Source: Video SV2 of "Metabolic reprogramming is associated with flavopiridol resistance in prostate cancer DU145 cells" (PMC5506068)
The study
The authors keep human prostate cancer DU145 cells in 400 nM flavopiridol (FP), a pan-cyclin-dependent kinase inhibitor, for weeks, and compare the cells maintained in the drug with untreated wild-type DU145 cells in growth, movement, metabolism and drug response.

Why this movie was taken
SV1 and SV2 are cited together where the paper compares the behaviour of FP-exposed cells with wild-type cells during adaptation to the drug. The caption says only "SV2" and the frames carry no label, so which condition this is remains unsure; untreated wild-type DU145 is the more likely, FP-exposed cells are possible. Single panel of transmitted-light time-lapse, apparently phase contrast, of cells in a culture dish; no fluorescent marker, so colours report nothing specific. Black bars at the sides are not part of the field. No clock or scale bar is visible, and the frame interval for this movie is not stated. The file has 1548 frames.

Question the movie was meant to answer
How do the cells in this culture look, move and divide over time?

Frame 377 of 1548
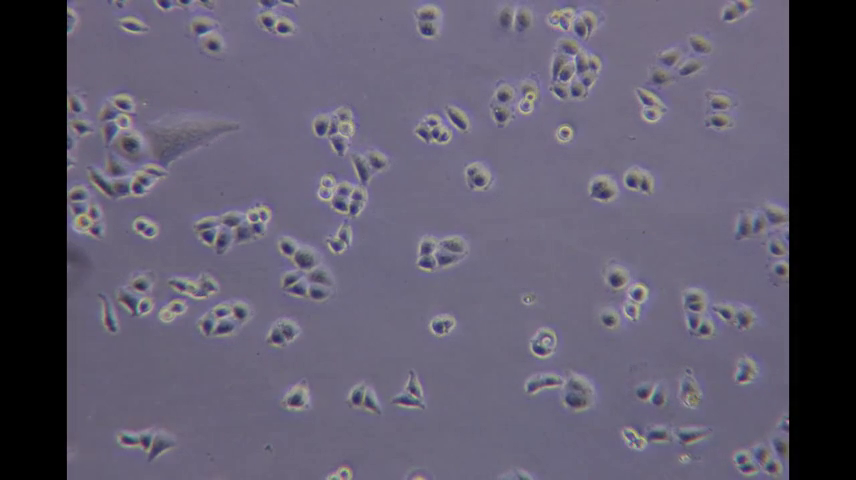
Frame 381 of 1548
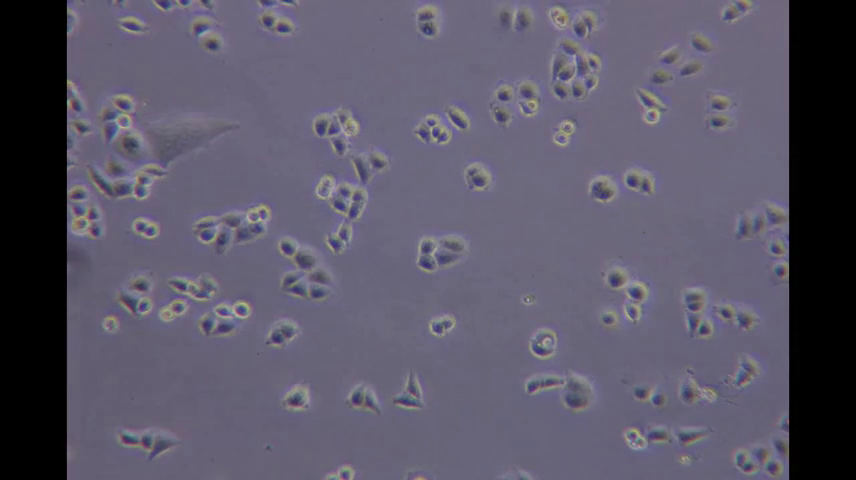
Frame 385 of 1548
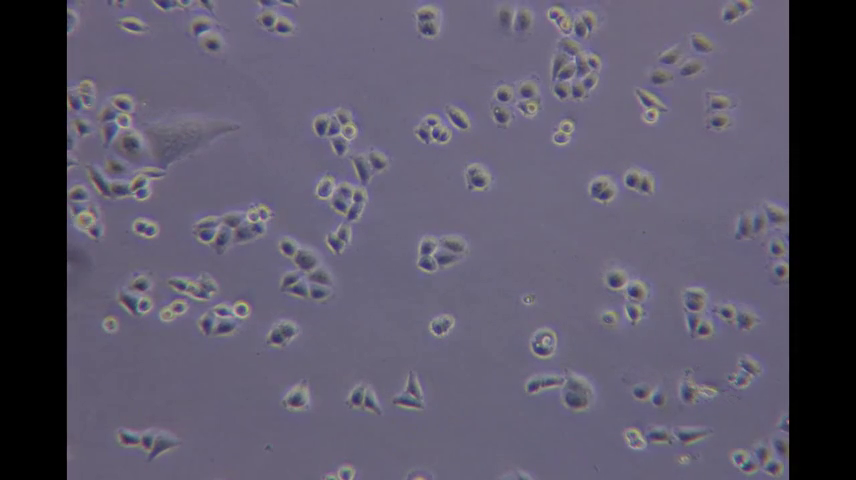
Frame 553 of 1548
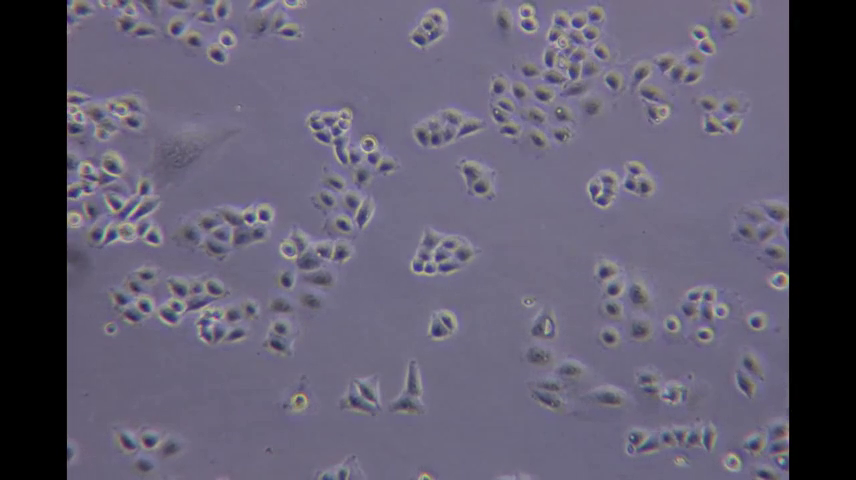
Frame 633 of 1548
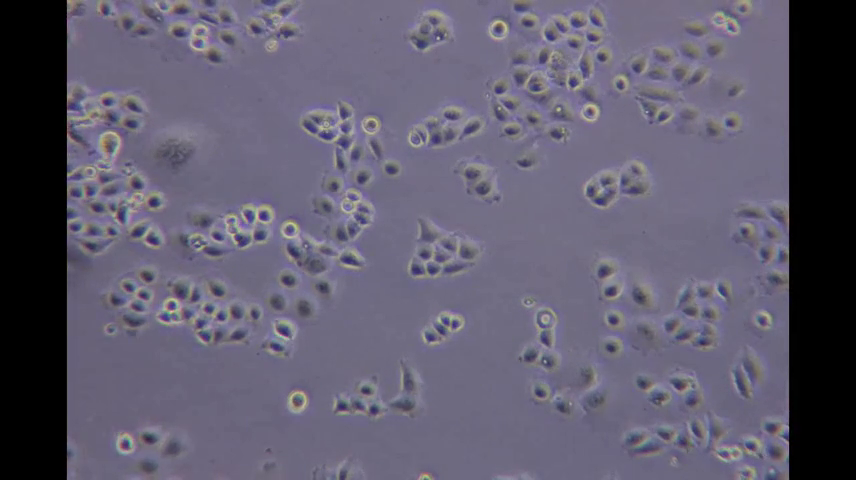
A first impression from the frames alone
Two clone styles coexist: compact, bright-edged and often slow-growing versus loose, evenly spaced and fast-growing. From about 530 the upper-right and lower-right clones consist of separated, flat, regularly spaced cells and gain many members. The top-centre founder, the right-hand pair and the block below the island stay tight, with sharp outlines and few cells up to about 745. The top-centre clone sits next to the loose cluster, so local medium is unlikely to explain the contrast. DU145 is known to form compact holoclone-like and dispersed paraclone-like colonies. Inference: heritable differences in cadherin adhesion and cycling may already exist among the founders. This matters for a study of drug adaptation, because selection could act on such variation.

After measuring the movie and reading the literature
Tight and loose colonies grow about equally
In one dish of untreated prostate cancer cells some small colonies stay tightly packed while neighbours spread apart, but the spread-out patches are large because many starting cells merged, and the nine units we traced showed similar growth per starting cell.

The tests a strong claim needs mostly failed or cannot be run. Replating, adhesion stains and drug tests are impossible from a movie. The one heritability proxy available, whether early spacing of unselected two-cell groups predicts later local spacing, gave nothing significant in nine comparisons on 9-11 groups. An earlier positive from five hand-picked lineages is therefore withdrawn as evidence.

What is seen: in this single field, units that look tight have nuclei 10.5-13.5 px apart at two cells (4 units), against 15.4-19.8 px in units that look loose (5 units); at four cells 11.9-15.0 against 17.1-20.2 px, with one lower-right unit starting tight and then loosening. The labels came from looks, so this measures the contrast but does not prove two kinds. A tight clone and a loose pair lie about 67 px apart. Optics alone do not explain it, since early edge strength is equal across field thirds, but spacing does rise toward the field edge, so a position effect remains possible.

What is not seen is a growth difference. Four tight units with six founders reach 22-24 cells by about frame 598-640; five loose units with seven founders reach 25-26. That is 3.7-4.0-fold against about 3.6-fold. Both groups contain slow members. The impression of fast loose clones comes from mergers: about nine founders built the upper-right cluster, with about five more to its right. Spacing across the field also forms one broad distribution, and most units loosen as time passes; the right pair loses its compact form and the island opens and then repacks.

The best account is ordinary graded variation in spreading within a wild-type line, with founder merging setting patch size. The cause is untested. Nothing here shows inherited cadherin or cycling states, or that flavopiridol selects among them.

The supplement identifies SV2 as wild-type cells without drug and calls them relatively uniform and fast dividing. The paper does not describe colony styles within wild type; its figures contrast the two lines, and broad CD44 staining in wild type is not linked to colony form. Tight, mixed and loose DU145 colonies, with time-lapse evidence of merging, are already published (PMC3935944), and there tight colonies are the larger, more proliferative ones. SV1 and SV3 cannot test repetition. Little is left as new beyond a correction of the growth claim for nine units.

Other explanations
1. Heritable adhesion-and-cycling classes already among founders: about 7%. For: early spacing difference; WT CD44 staining is broad; DU145 colony types are published. Against: unbiased persistence test null, growth per founder overlaps, no two-class spacing. In DU145 the published tight holoclones are the larger, more Ki-67-positive colonies, the reverse of compact = slow.
2. Founder number or density alone sets style: about 8%. For: loose patches have many founders. Against: single-founder loose pairs exist (upper-left, upper-right right-side, pair beside top-centre).
3. Local dish surface, medium or field-position effect: about 7%. For: looser spacing toward the field edge. Against: unlike neighbours 67 px apart; sharp pair near loose units.
4. Optics alone: about 3%. For: softer edges at right late on. Against: early edge strength equal across thirds; nuclear spacing itself differs.

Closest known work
Nearest opened: PMC3935944. DU145 single cells form tight holoclones, mixed meroclones and loose paraclones (1470, 753, 261 cells/cm2); origins back-tracked by time-lapse every 4 h; about 27% of holoclones not single-cell derived; Ki-67 86.6/71.7/58.9%. Same: tight, intermediate and loose colonies and merging of founders in DU145. Differs: two-week colonies and replating versus the first 2-4 divisions here. Left as new: only matched-cell-number spacing and growth per founder for 9 units in one field.
PMC5527446 (opened): scores colonies as compact, loose or scattered in docetaxel-resistant PC-3 and DU145 sublines and parents; no lineages.
PMC2910720 (opening of abstract only): p120ctn depletion reduces cadherins and cell-cell adhesion in DU145; possible mechanism, untested here.
PMC12051713 (opening of abstract only): clonal dispersal by barcoding in colorectal cancer.

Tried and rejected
Compact = slow, loose = fast: not upheld in 9 traced units. Two discrete classes: not supported. Lineage memory: first positive on 5 selected lineages, then null on unselected doublets. Optics as main cause: rejected. Fixed-box spacing mixes founders, replaced by matched cell number. Other movies unsuitable. Cannot be run: replating, E-cadherin/vimentin/CD44 stains, drug response of picked colonies. Limits: one field, one movie, counts by eye and not blinded; detector misses flat and mitotic cells. The stated 25 min per second was not used for cycle times: at an assumed 25-30 frames per second two doublings in about 600 frames would take only 8-10 h, implausibly short.

